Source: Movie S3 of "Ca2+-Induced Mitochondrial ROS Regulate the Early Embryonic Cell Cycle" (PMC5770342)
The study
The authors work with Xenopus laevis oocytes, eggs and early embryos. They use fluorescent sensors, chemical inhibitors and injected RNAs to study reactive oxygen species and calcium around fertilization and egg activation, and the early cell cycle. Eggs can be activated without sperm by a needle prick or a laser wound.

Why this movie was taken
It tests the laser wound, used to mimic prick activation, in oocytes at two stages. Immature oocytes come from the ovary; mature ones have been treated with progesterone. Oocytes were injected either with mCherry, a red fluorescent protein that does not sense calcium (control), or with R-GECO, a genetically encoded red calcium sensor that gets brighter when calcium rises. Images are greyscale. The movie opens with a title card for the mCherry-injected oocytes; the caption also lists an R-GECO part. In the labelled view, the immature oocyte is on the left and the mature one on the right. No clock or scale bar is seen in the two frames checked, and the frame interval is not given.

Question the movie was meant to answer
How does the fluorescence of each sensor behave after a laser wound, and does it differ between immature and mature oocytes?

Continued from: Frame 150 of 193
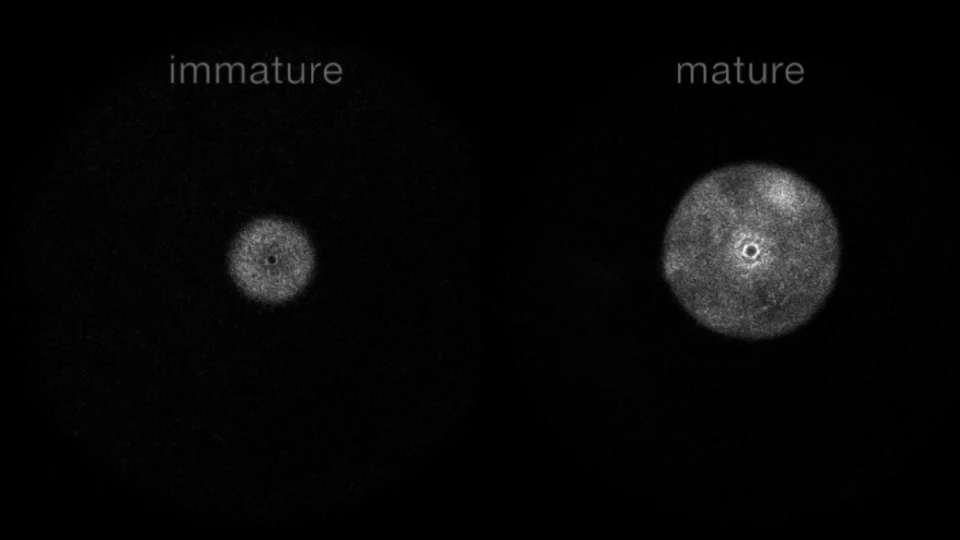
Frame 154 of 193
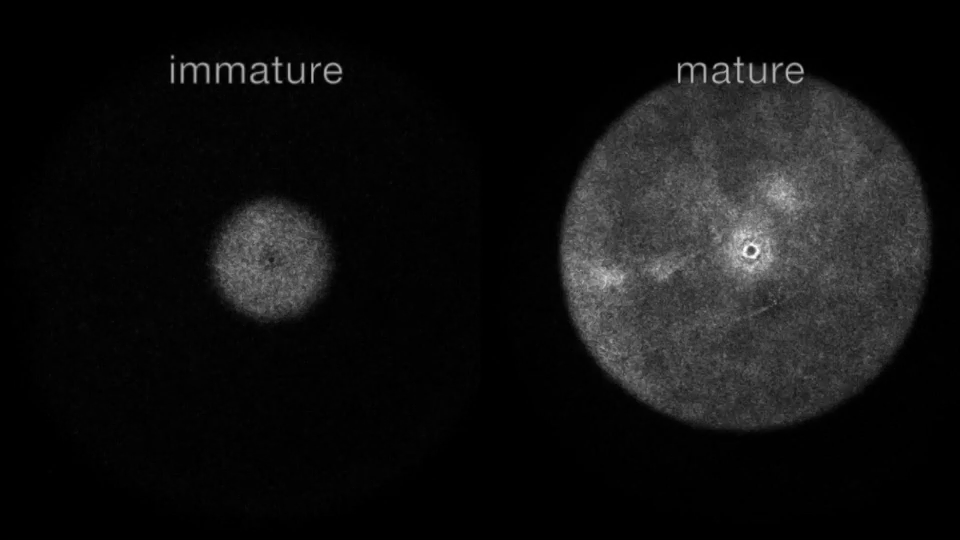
Calcium is now crossing the mature oocyte as a regenerative wave: its front adds nearly equal distance, about a tenth of the cell's diameter, at each new image, roughly doubling the disc's radius while the edge stays sharp. It has probably recruited store after store through calcium-sensitised IP3 receptors. Calcium behind the front stays raised rather than returning to rest, consistent with weak clearance after maturation. The brightest patches stay put as the front passes, so they probably mark extra sensor or thinner pigment. The growing glow around the wound may be partly non-calcium, as with mCherry.

The immature oocyte's disc also widens, but much less and in shrinking steps. Entry and diffusion, perhaps with limited store release, fit that better than a full relay, since a saturated sensor could also look flat with a sharp edge. Its dark core is filling in, perhaps with sensor or by early repair, as the first pit did in the immature mCherry cell. Both edges advance, which rules against photoactivation of a fixed target.

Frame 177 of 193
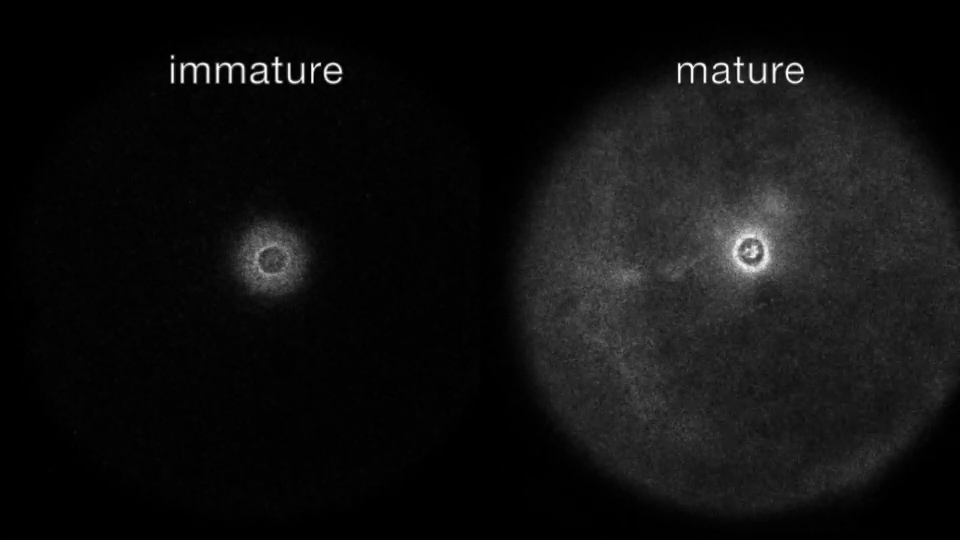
Calcium now fills the visible face of the mature oocyte but retreats to the wound in the immature one. In the mature cell the front soon reaches the limb, where its sharp edge gives way to the soft outline of the curving cell. Away from the wound the signal then sinks by about a third but stays well above rest, so clearance is probably weak; bleaching may add to the decline.

The immature disc widens slightly, then dims and shrinks from its margin inward to a small halo, while signal beside the wound barely falls. Its stores evidently fail to sustain a relay, and pumps probably outpace the source except near the wound, where entry may continue. Its first pit fills and a wider dark disc with a bright rim takes its place. The immature mCherry cell did the same, so this is wound structure rather than a calcium pattern.

The mature cortex also contracts: as the front reaches the limb, bright patches shift toward the stationary wound by about a tenth of their distance, then nearly stop. Calcium-triggered contraction, known in activated eggs (PMC4227238), probably drives this. The mature mCherry cell showed no such movement, so its halo did not need it, and that cell may not have activated. Here the wound's pit also fills, and a bright collar forms around it and starts to tighten, probably as repair begins.

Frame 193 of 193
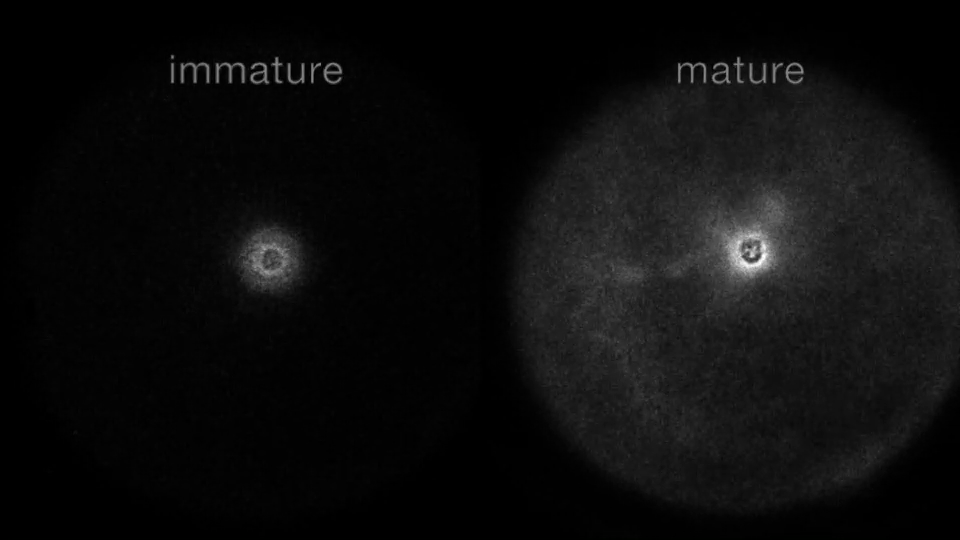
Calcium keeps falling in both R-GECO oocytes, but on different scales. The mature cell dims slowly and fairly evenly yet still glows across its visible face, far above its level before the wound, as expected if calcium is cleared weakly after the wave; bleaching may contribute. No second wave appears. Its collar draws in around the core, and the halo beside it fades less than the rest of the cell, so it stands out more; mCherry gathered in the same place in the control, so cytoplasm could explain part of it. The bright patches now barely move, so cortical contraction has largely stopped or become too slow to see.

The immature cell's halo shrinks a little further around the wound. Its mCherry counterpart showed no such broad halo, so this is probably residual calcium, with entry or local release nearly balanced by removal. Both dark cores narrow slightly, probably through slow closure like that in the mCherry pair, but neither heals.

In these examples, wounding raises calcium at both stages, but only the mature cell relays it across the visible cortex. Granule release and meiotic exit are not shown.

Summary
The Xenopus oocyte responds to a wound according to its meiotic stage. From other work, maturation sensitises IP3 receptors and weakens calcium export, so a local rise can become a wave that activates the egg. With no known frame interval, times are frame numbers; each image is held for two frames.

In the mCherry pair (frames 48–100), the laser opened a dark core in each cell by frame 50. The mature cell gathered signal in a local collar and halo, mostly by frame 73. In the immature cell the first pit filled, then a wider dark disc emerged gradually and gained a bright edge. Both openings began to narrow after about frame 80. No wave crossed either.

The R-GECO cells were dim in their single image before wounding (frames 148–149). By frame 150, calcium rose as a disc around each wound. The mature front advanced almost evenly through frame 154 and reached the limb by about frame 158, probably by store-to-store release; the cortex then contracted toward the wound until about frame 168. Signal sank slowly but stayed above rest at frame 193. The immature disc widened in shrinking steps until about frame 158, then shrank to a halo. Neither wound fully healed on view.

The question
R-GECO brightens strongly after wounding at both stages, but spreads across the visible cell only in the mature oocyte; in the immature one it stays around the wound and retreats. mCherry shows no wave at either stage (frames 50–100), only local changes, so movement, leakage or bleaching does not explain the R-GECO wave (frames 149–177). The close halo in the mature cell could be partly non-calcium.

The movie answers clearly for these four cells. It answers only partly for the stages in general: one cell represents each condition, laser dose may have differed, and speed and calcium concentration cannot be measured.

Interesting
1. The immature oocyte's calcium disc spreads well beyond its wound, then collapses inward. Pumps may overtake entry plus limited store release. The confinement is clear; the mechanism is a guess. In the study's companion movies, mature oocytes with EGTA or IP3 phosphatase also keep only a fading local glow, so a local rise does not need the wave. Calcium-free medium, IP3-receptor block and pump inhibition in immature cells would separate the sources.

2. The mature R-GECO cell's bright patches move toward its wound by about a tenth of their distance as the wave reaches the limb, but specks around the mature mCherry wound stay put while its halo builds. I am confident of both observations. Contraction therefore probably follows the calcium wave, and the halo has another, local cause; the mCherry cell may not have activated at all. Imaging mCherry and a green calcium sensor in one cell, with and without actomyosin inhibitors or a calcium chelator, would test it.

3. Calcium falls slowly across the mature oocyte after the wave. This could reflect weak export, though bleaching or sensor saturation may distort the decay; I am moderately sure. A ratiometric, lower-affinity sensor and restored plasma-membrane pump activity would test this.

